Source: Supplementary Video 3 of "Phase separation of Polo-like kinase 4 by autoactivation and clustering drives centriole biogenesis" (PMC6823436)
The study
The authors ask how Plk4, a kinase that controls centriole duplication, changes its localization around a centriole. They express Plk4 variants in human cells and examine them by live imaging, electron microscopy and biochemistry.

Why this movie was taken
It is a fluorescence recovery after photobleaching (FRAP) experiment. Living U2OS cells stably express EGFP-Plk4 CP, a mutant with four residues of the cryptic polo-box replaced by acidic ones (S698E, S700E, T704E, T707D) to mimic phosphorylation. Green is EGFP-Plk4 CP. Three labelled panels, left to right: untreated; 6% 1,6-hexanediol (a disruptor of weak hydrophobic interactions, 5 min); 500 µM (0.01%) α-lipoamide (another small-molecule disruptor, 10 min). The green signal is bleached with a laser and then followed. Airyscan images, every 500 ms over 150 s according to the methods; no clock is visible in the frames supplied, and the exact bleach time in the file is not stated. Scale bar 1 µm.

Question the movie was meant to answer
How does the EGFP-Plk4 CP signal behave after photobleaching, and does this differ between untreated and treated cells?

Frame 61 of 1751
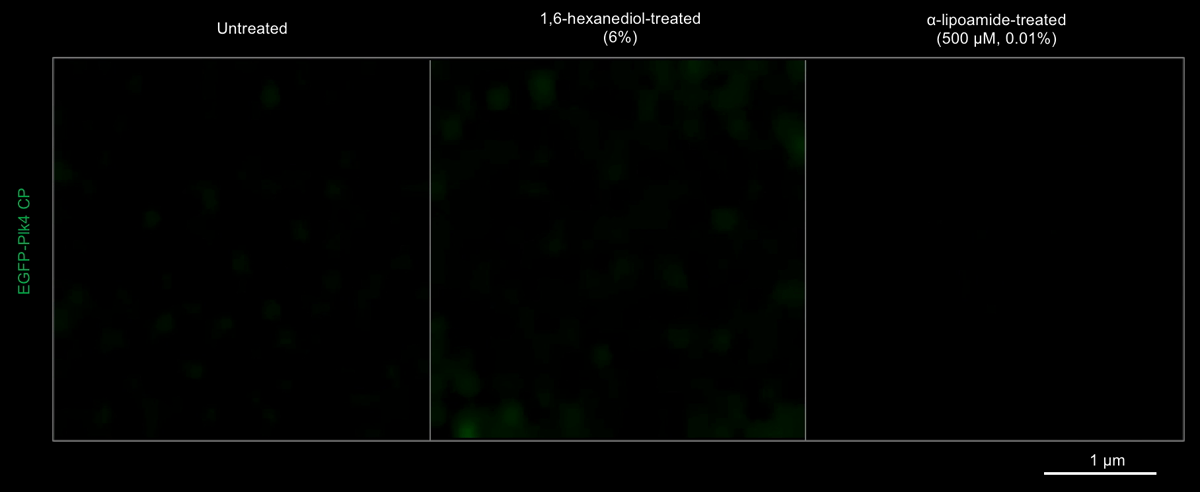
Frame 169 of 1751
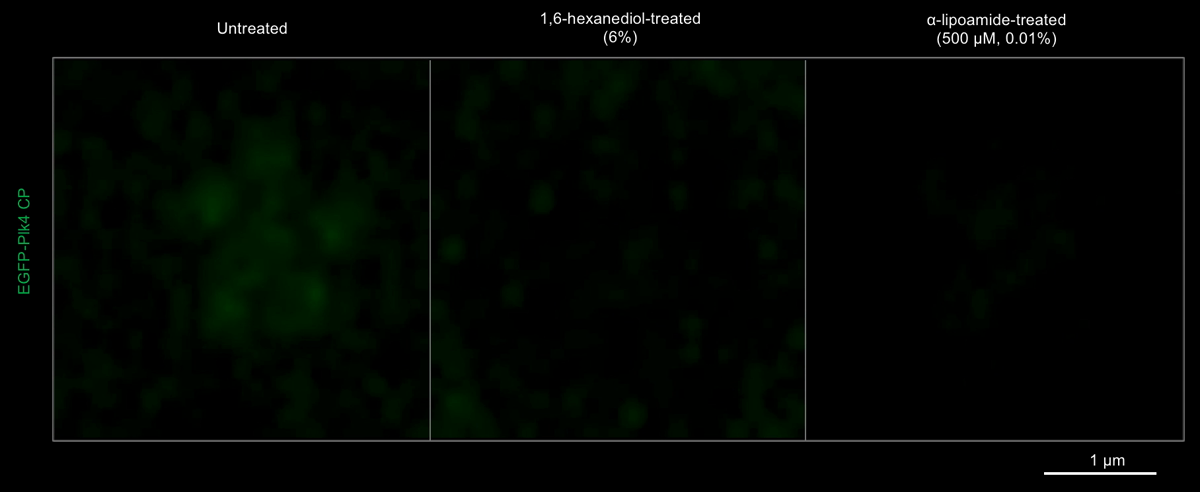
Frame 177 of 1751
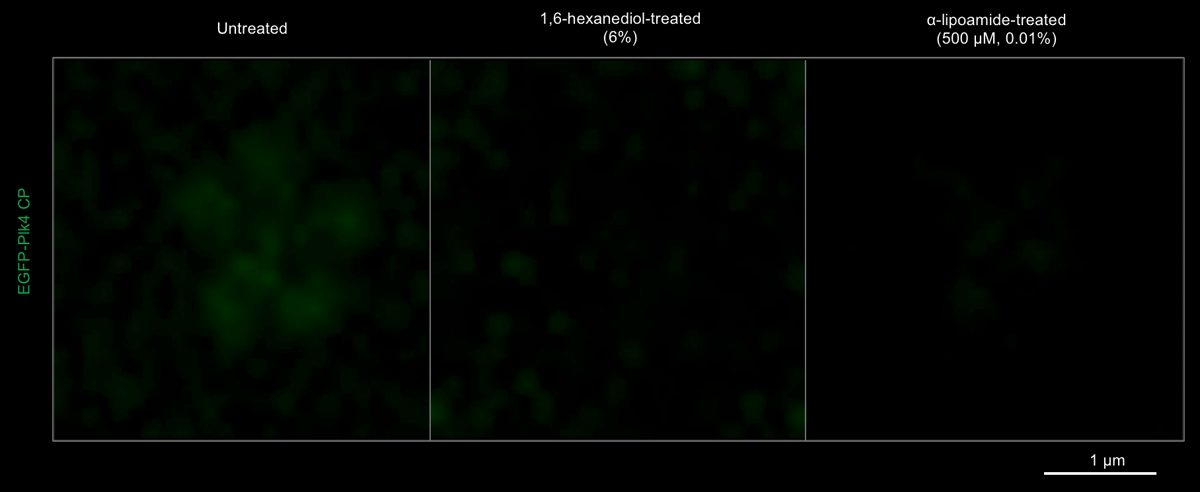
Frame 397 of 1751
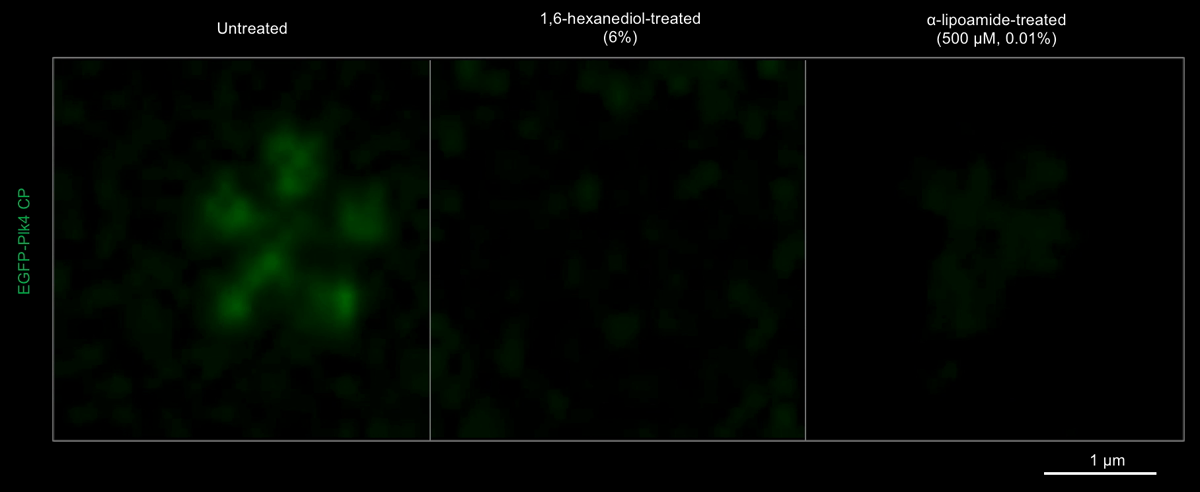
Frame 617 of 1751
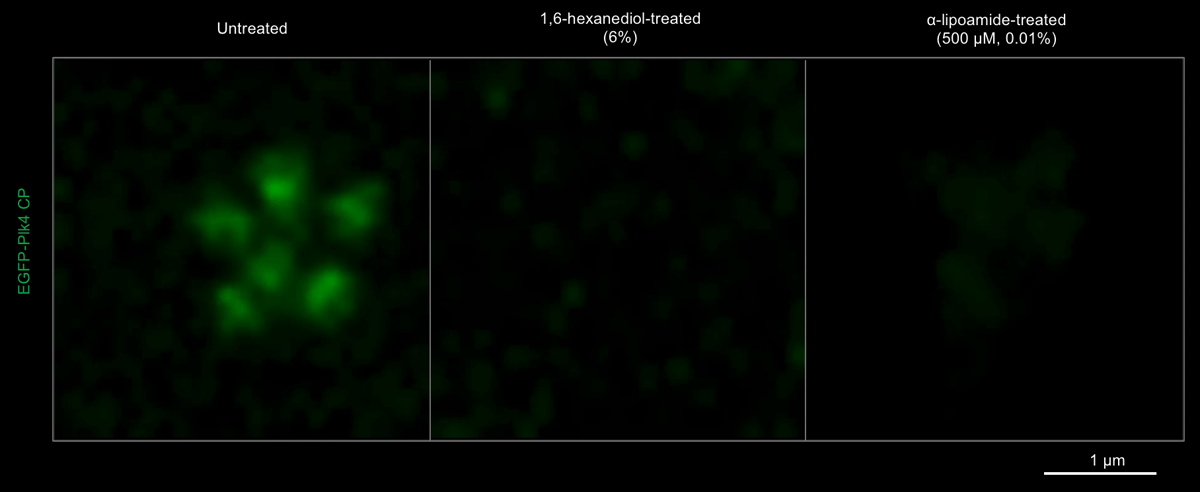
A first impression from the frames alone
Lipoamide recovery has a decelerating, roughly square-root-of-time shape, unlike the exponential-like untreated recovery. The noted values for the lipoamide clumps (about 2% at frame 169, 6% at 397, 8% at 617, 10% at 813, 12% at 1013, 13% at 1117, 15% at 1457 and 16% at the end) bend over early. One slow exponential heading for full recovery would still be almost straight and would predict about 3% at 397 and 5% at 617. Square-root scaling to the final value predicts about 7%, 9%, 11%, 12%, 13% and 14-15% from frame 397 onward, close to what is noted; the earliest point falls below it, where a clipped black level could hide signal. The untreated values (40%, 55%, two thirds, about 80%) look more like exponential filling of well-mixed bodies. Established: uptake limited by diffusion into a dense material follows the square root of time at first. Inference: lipoamide may leave a dense, poorly permeable assembly, so the treatments may differ in the limiting step and not only in speed. This weakens my earlier view that uniformly slow exchange explains the clumps as well as any alternative. A small mobile fraction, a depleting pool or imaging bleaching could also bend the curve.

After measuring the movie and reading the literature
Lipoamide slows Plk4 recovery; the cause stays open
After bleaching, the one lipoamide-treated Plk4 clump filmed refills slowly and ever more slowly, as the paper's own graph of 16 clumps already shows, but the data cannot say whether the drug changes what limits refilling or only how fast it goes.

What could not be tested comes first. A change of limiting step needs size scaling, longer follow-up and raw curves of single clumps; the movie holds one lipoamide clump, 150 s long, with black level clipped. The claim therefore cannot be settled here.

What is seen is slow, decelerating recovery in 1 of 1 clump: 3% of pre-bleach at 15 s, 8% at 48 s, 13% at 98 s, 16% at 148 s, with the slope halving. One slow exponential heading for full recovery is rejected. The authors' mean of 16 coagulates shows the same bend.

Is it a square root? In the movie the whole-clump signal does not decide (the exponential wins 37% of bootstrap draws), while the core mask prefers the square root. The exponent moves with assumed display gamma. In the published mean the lipoamide curve is nearer a square root than an exponential, but flatter, with exponent 0.42, and two rates or a power law fit several times better. The untreated mean is nearer an exponential over 150 s, so the first reader's contrast partly holds; yet one exponential misses it clearly, and up to 25 s its exponent is also near one half. Diffusion into a sphere describes both means roughly, with rates about 65-fold apart. Different speed could therefore produce much of the contrast.

Where the signal returns is a better test, since theory expects a gradient when diffusion inside limits exchange. The result is mixed. Late, the rim has refilled more than the core in 8 of 8 sampled frames (1.31-1.50), beyond pre-bleach null frames (0.93-1.01) and beyond blur (at most 1.21). This goes against simple uniform exchange and inside the range simulated for diffusion. It reversed my own earlier use of that number. Early, the order is opposite: 0.54-0.66 at 10-20 s, below every simulated diffusion case and within the clipped uniform cases. Stronger clipping than I simulated could hide an early rim; growth or loosening at the edge could produce a late one.

I favour, at about 0.55, strongly slowed exchange or trapping acting on an already multi-phase process, with surface-limited penetration at about 0.2. Both are inferences. Young Sf9 condensates without lipoamide also recover in a fast and a slow phase.

The paper plots the curve without analysing it and says lipoamide gave 'similar results' to hexanediol, although its own graphs show hexanediol flat and lipoamide at about a fifth. The bend is thus already in print; only the cause is open.

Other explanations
(1) Diffusion into dense material (first reader): about 0.2, raised from my earlier 0.12. For: the late rim excess above; simulated diffusion gives 1.22-1.90 late, which contains the observed value; full-sphere diffusion fits the lipoamide mean (rmse 0.0053). Against: diffusion should begin rim-heavy and then fall, but the ratio rises, 0.54-0.66 at 10-20 s (3 of 3 frames), 0.80-0.97 at 20-40 s (6 of 6), about 1.37 late; every simulated diffusion case at 4% fill gave 1.23 or more, uniform with clipping 0.17-0.91. A black offset above 3 counts was not tried and could hide an early rim. Sphere diffusion also fits the untreated mean (rmse 0.015), with a rate about 65 times higher, so even if true it could be a change of speed, not of limiting step. 
(2) Growth or loosening at the clump edge: about 0.1. It would explain a rim ratio that rises with time; no dedicated test. 
(3) Unequal clumps or sites averaged together: could be part of the best explanation; a lognormal mixture needs sigma 3.7 (rmse 0.0036). Averaging cannot explain the single movie clump. 
(4) Display scaling sets the exponent in the movie: about 0.1 as sole cause of the shape. The bend also appears in the authors' intensity plot. 
(5) Pool depletion or imaging bleaching: about 0.05-0.1, untested; Methods claim low bleaching.

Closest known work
Nearest: PMC6823436 (source; opened), which plots the same curve, unanalysed; left as new is only the shape analysis and the late rim excess in one clump. PMC13645380 (passages opened): diffusion-limited exchange leaves a pronounced gradient, other limits refill uniformly, two mobility classes give double-exponential recovery; theory and DNA nanostars, no Plk4. PMC8580480 (passages opened): single-exponential fits are an approximation; spatial data are needed. PMC6472344 (passages opened): centrinone alters Plk4 condensate FRAP; no lipoamide result found. PMC12463676 (passages opened): lipoamide reduces FUS-G156E hardening, the opposite direction to the slowed exchange here, different protein. PMC11424094 (abstract only): interface resistance.

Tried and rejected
My first reading used the late rim ratio (1.37) as evidence against diffusion; a uniform-refill control and null frames reversed that, and it is withdrawn. My statement that the exponential/square-root contrast is missing from the published means was too strong and is narrowed. Fixed core mask for the untreated cluster rejected because the cluster moves through it; hexanediol whole-panel values go negative, so only its core mask (about zero) was used. Lobe-size test failed: 4 touching lobes, final 0.126-0.163, exponents 0.51-0.67. First diffusion simulation too coarse, repeated finer, where the fitted exponent was still 0.71, so only its spatial output is used, on an assumed 3D shape. Video 1 gave exponent 0.78 with a lag while its published plot rises at once, which I attribute to clipping.

